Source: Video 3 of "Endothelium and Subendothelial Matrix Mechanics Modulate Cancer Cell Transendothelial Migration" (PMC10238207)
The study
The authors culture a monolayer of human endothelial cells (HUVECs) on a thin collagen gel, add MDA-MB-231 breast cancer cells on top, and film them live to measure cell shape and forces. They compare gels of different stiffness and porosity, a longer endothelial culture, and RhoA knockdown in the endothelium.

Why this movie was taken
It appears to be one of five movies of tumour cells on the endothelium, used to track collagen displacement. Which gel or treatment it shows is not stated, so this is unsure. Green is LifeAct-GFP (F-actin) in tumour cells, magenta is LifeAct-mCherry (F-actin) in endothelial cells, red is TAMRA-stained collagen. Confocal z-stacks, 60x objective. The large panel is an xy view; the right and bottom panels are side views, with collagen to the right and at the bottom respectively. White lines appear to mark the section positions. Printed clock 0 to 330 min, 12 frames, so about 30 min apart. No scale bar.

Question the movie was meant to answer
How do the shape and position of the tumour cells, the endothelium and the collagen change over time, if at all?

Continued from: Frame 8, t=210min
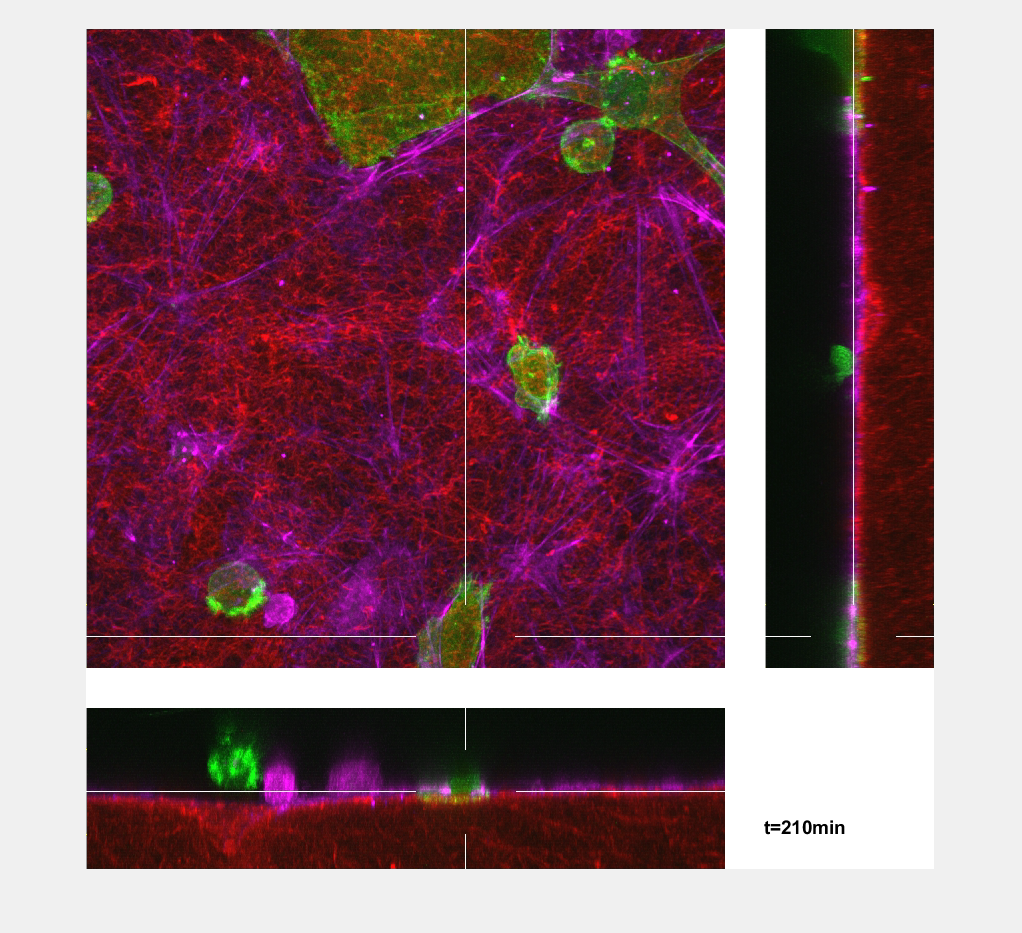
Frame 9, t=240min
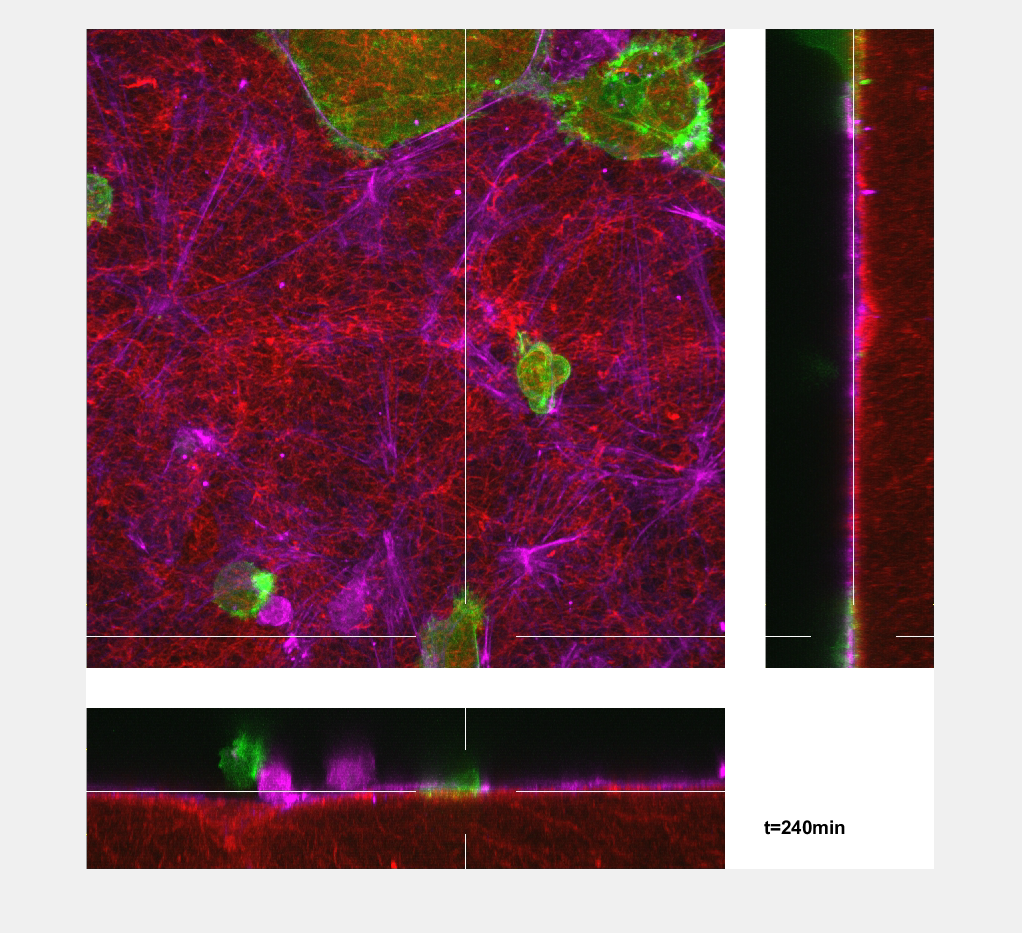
Tumour cells at the upper opening have gone from pulling to spreading, while the central cell's crossing has stalled further. The upper neighbour, strung between long arms at 210 min, now belongs to a broad LifeAct area with a fringed, actin-rich edge. The round tumour body beside it is gone as a separate body, and spread, ruffling LifeAct occupies that region. It probably flattened into or beneath its neighbour, though a reabsorbed bleb or a cell that let go is possible. The HUVEC rim over the large spread cell starts to slide back across it.

The central cell has swapped most of its spiky protrusions for smooth lobes, probably blebs, suggesting cortical contraction. A small LifeAct foot still touches the collagen at the edge of the brightened patch, so it keeps some anchorage. Fibres continue to converge there, more slowly and less evenly.

The lower tumour cell keeps a flat foot on collagen and sends frayed LifeAct from its tip, but the foot no longer sits as deep, so the matrix has probably sprung back or the protrusions have withdrawn. Nearby, HUVEC actin condenses into a tight star, suggesting tension has rebuilt locally after loosening.

The lower-left cell's LifeAct crescent has swung toward the endothelial mass, over which it now leans, so contact is renewed.

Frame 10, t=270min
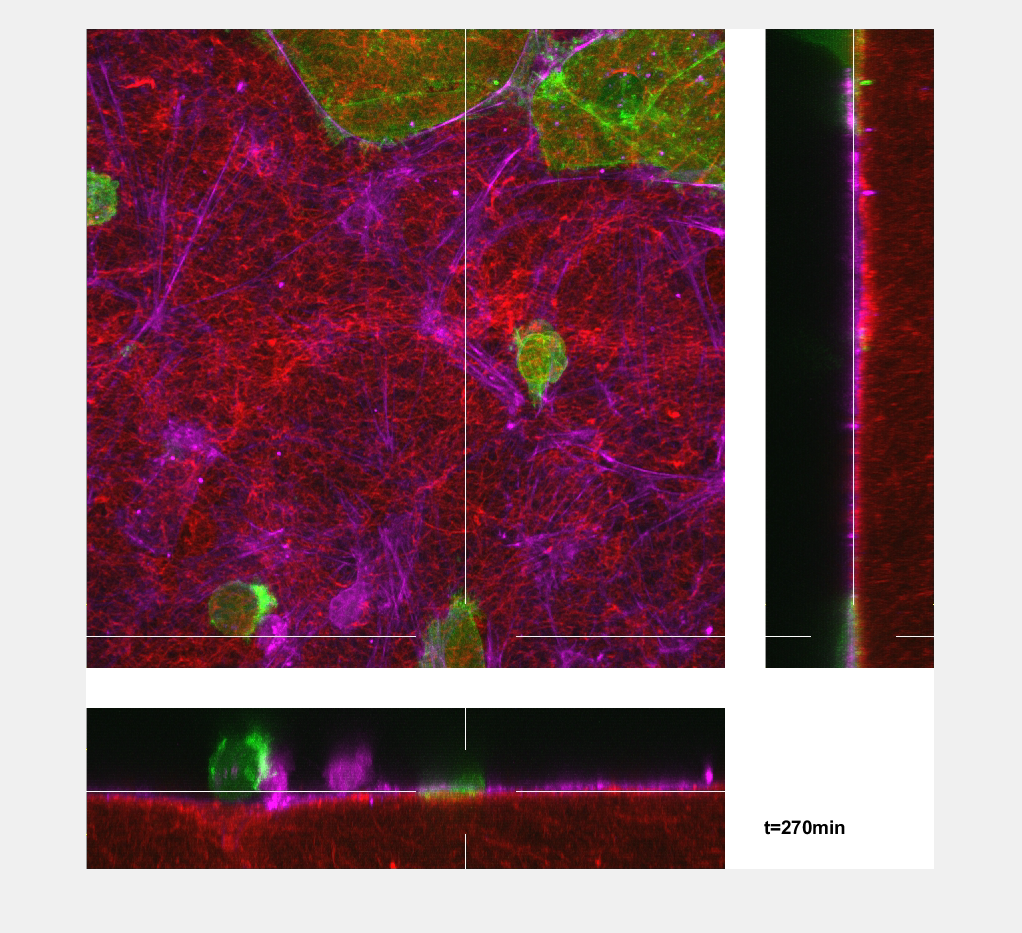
The upper neighbour has turned its spreading front into a broad, anchored sheet, and the endothelium has drawn a tensed border around it. At 240 min this tumour cell area had a bright, fringed edge; now its margin is nearly straight, LifeAct bundles cross its interior, and a HUVEC actin cable lies along its lower side. Ruffling protrusion has probably given way to adhesion-anchored contractile bundles, while the HUVEC edge is pushed back, recoils, or both. Over the large spread cell the opposite is happening: the HUVEC rim continues to slide back over it.

Endothelial tension seems to be shifting rather than rising everywhere. The tight star near the lower tumour cell has dispersed, so its recovery was brief, and other foci loosen, while parallel bundles strengthen beside the central cell. That cell has merged its lobes into a rounder body with a tapered foot near the bundle's end, and still touches the brightened collagen. Fibres creep further toward this patch, having moved by up to a third of a rounded tumour cell's diameter since 150 min.

The lower tumour cell keeps its now shallow foot and low mound. The lower-left cell still presses its LifeAct crescent against the endothelial mass; it looks larger in side view partly because it moved toward the section.

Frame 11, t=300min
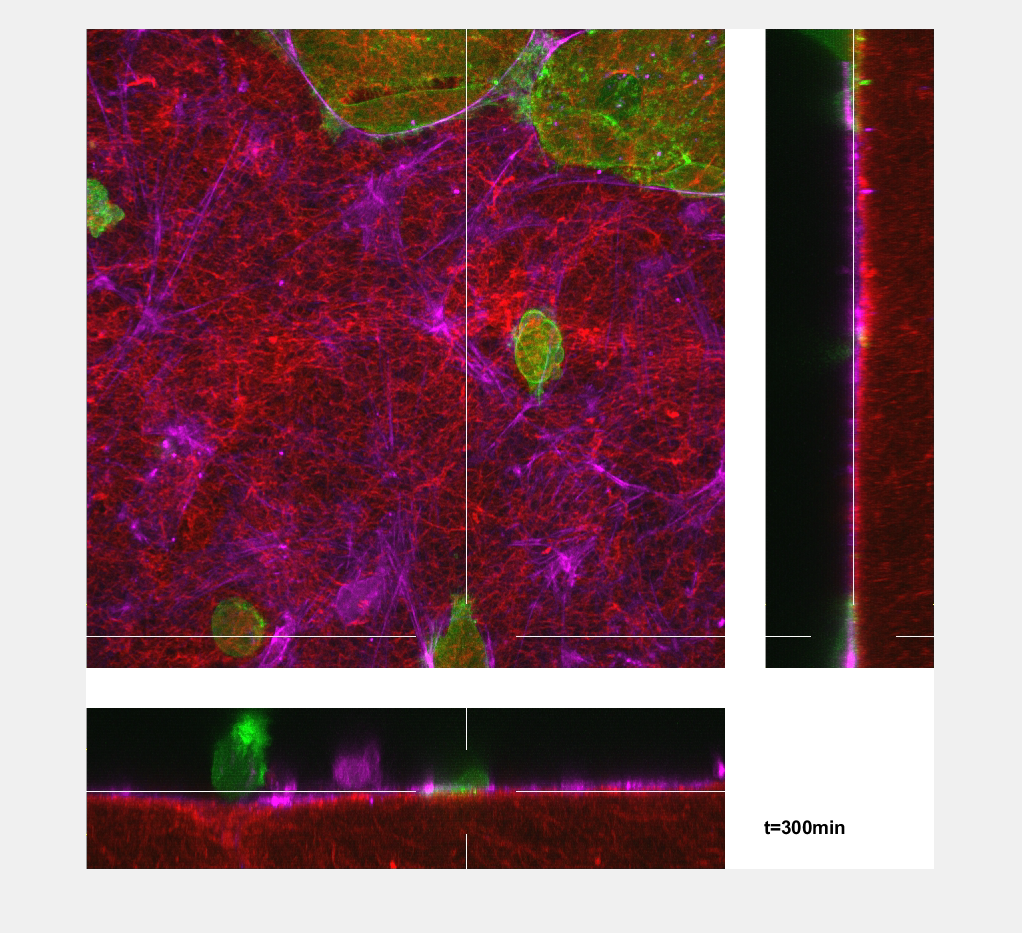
The endothelial mass beside the lower-left tumour cell has flattened, so its earlier rounding was possibly a reversible contraction. The mass, tall at 270 min, is now a low, streaked strip of actin on the collagen. Alternatively, a rounded body detached and left only this strip, so injury is not excluded. As that contact surface sank, the tumour cell's LifeAct crescent moved to a ruffled cap at its top, away from the endothelium. Its polarity is still wandering, with no foot breaching the sheet. The separate HUVEC dome does not re-flatten.

HUVEC tension has rebuilt around the lower tumour cell: bundles converge on its flank, the nearby star re-forms, and the cell tapers to a frayed point while its shallow foot stays on the collagen. These foci seem to pulse, making and breaking within about 30 min.

In the upper opening, a slit exposes collagen within the large spread area, bordered by a curved LifeAct bundle. It may be a tear in a thin, tensed lamella or a parting between overlapping cells. The HUVEC rim has slid further over this area.

The central cell becomes a smoother oval but keeps its foot, whose LifeAct strengthens against the collagen. The fibres there are now almost still, so gathering is ending without release.

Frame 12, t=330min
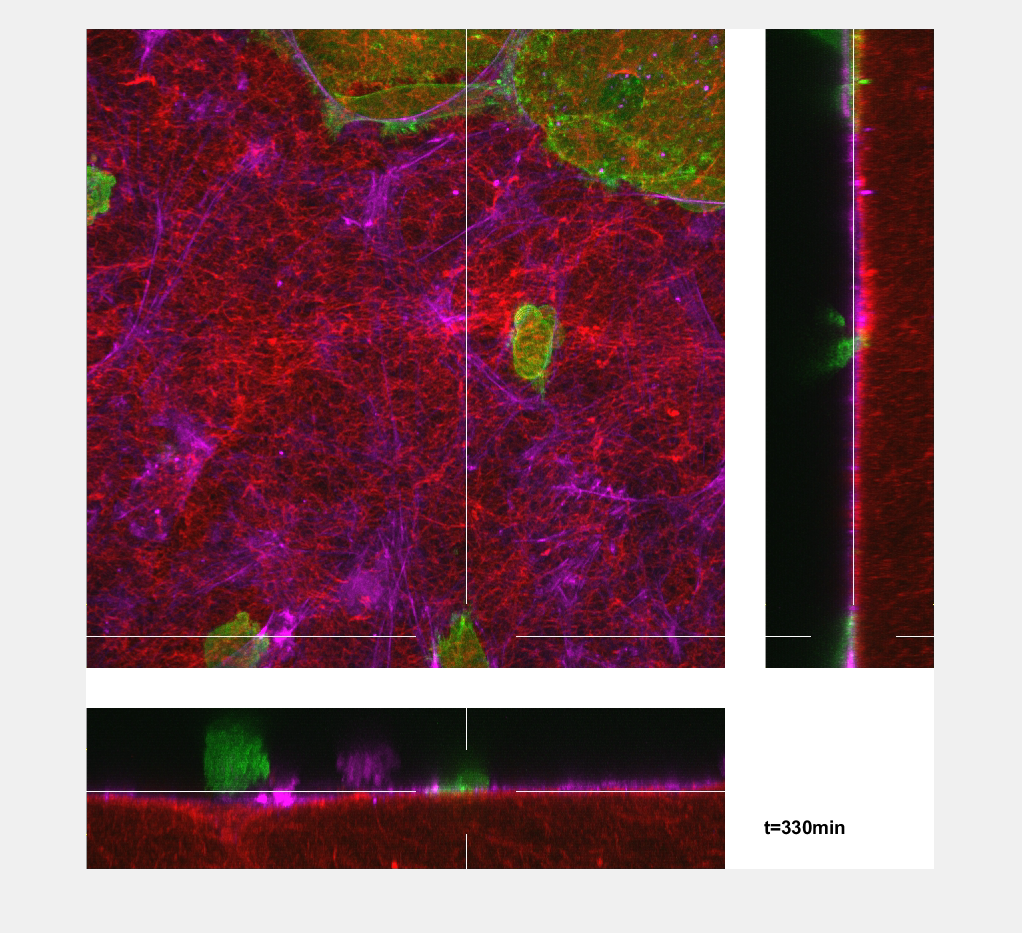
The endothelium beside the lower-left tumour cell is condensing again, but it stays low. Its streaked strip has become dense foci against the tumour cell, which fits renewed local contraction without the earlier rounding. The tumour cell has lost its LifeAct cap, broadened, and roughened its edge. Actin is now spread over the tall body, with no clear foot through the sheet.

At the upper opening, the slit has lengthened as tumour LifeAct fringes push past the endothelial cable, including at the neighbour's previously straight margin. In the side view the HUVEC layer now covers nearly all of the tumour actin that was exposed from 150 min, so the gap is being re-covered while the tumour cell stays on the collagen beneath.

The central cell is lobed again. Its body stays above the sheet, but in the side view a stalk-like foot reaches the collagen at the edge of the brightened patch, so it remains anchored, with blebbing and an incomplete breach side by side. The lower tumour cell frays its tip but keeps its shallow foot, while the nearby HUVEC star disperses, again suggesting transient tension.

The fibres have stopped converging, yet the patch stays bright, so the collagen has been held or lastingly rearranged. Matrix displacement here was mainly in the plane of the gel, with little change in depth.

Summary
HUVECs form a thin contractile sheet on collagen, and tumour cells cross it by finding or making gaps, extending actin-rich feet to the matrix and flattening. At 0 min most tumour cells were round and sat above the sheet. By 30 min one at the upper edge had spread against the collagen, though its crossing was not seen. Its opening, lined by an endothelial actin cable, widened abruptly at 150 min; neighbours spread there from 90 min, and the HUVEC rim slid back over the first cell from 240 min. The lower tumour cell reached collagen at 120 min, formed a lens set into the gel surface by 150–180 min, then became shallower and stayed in the breach. The central cell put feet down at 150 min, withdrew into lobes from 210 min, but kept or regained a foot on the collagen. The lower-left cell stayed tall, repeatedly repolarising beside an endothelial mass that rounded up and flattened at 300 min. From 150 min collagen fibres converged on a patch beside the central cell, stopping by about 300 min. HUVEC foci formed and dispersed, probably reflecting shifting actomyosin tension. Force itself was not measured.

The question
All three layers changed. Tumour cells changed shape and position (compare 0, 90, 180 and 330 min): some spread at collagen level, the lower and central cells breached incompletely, and the lower-left one stayed above the sheet. The endothelium changed too, with rim cables, rounding cells and a gap that opened and was re-covered. Collagen moved mainly in plane: between 150 and 270 min fibres shifted by up to a third of a rounded tumour cell's diameter toward the patch, which brightened well beyond the deep gel. Depth changed less: a shallow bow there, a brief depression under the lower cell, and a dip under the lower-left cell that was present at 0 min and did not deepen. The cause is unresolved. In the paper's movie of endothelial junctions and collagen, with no tumour cell visible, collagen also moves, and less after RhoA knockdown, so HUVEC traction could suffice. The condition shown here is still not stated.

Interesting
1. Fibres gather beside the central cell and the patch stays bright after movement stops. It adjoins both HUVEC bundles and the tumour cell's feet. Confidence is high for the convergence and low for its source. Relaxing each cell type separately, then checking whether the fibres spring back, would test source and permanence.

2. Tumour cells near the upper opening spread widely, while a standing patch without endothelial actin, about one diameter from the lower-left cell, was never used. A gap alone may not be enough; contact, tension or cell state may matter. Confidence is moderate for the contrast and low for the cause, since the patch may be thin HUVEC cytoplasm. Laser-made gaps of defined size, with tumour cells added at set distances and a HUVEC membrane marker, would test it.

3. Endothelial foci make and break within about 30 min, and one HUVEC rounds into a dome from 120 min without visible tumour contact. Similar rounded HUVECs appear in the paper's other movies. HUVEC monolayers are known to open gaps without crossing cells, and cancer cells often use them (PMC6497229). Confidence is moderate for the cycling and low for gap opening; the dome could also be a dying cell. Imaging a junction marker, a RhoA sensor and a death marker every minute, with and without tumour cells, would test it.

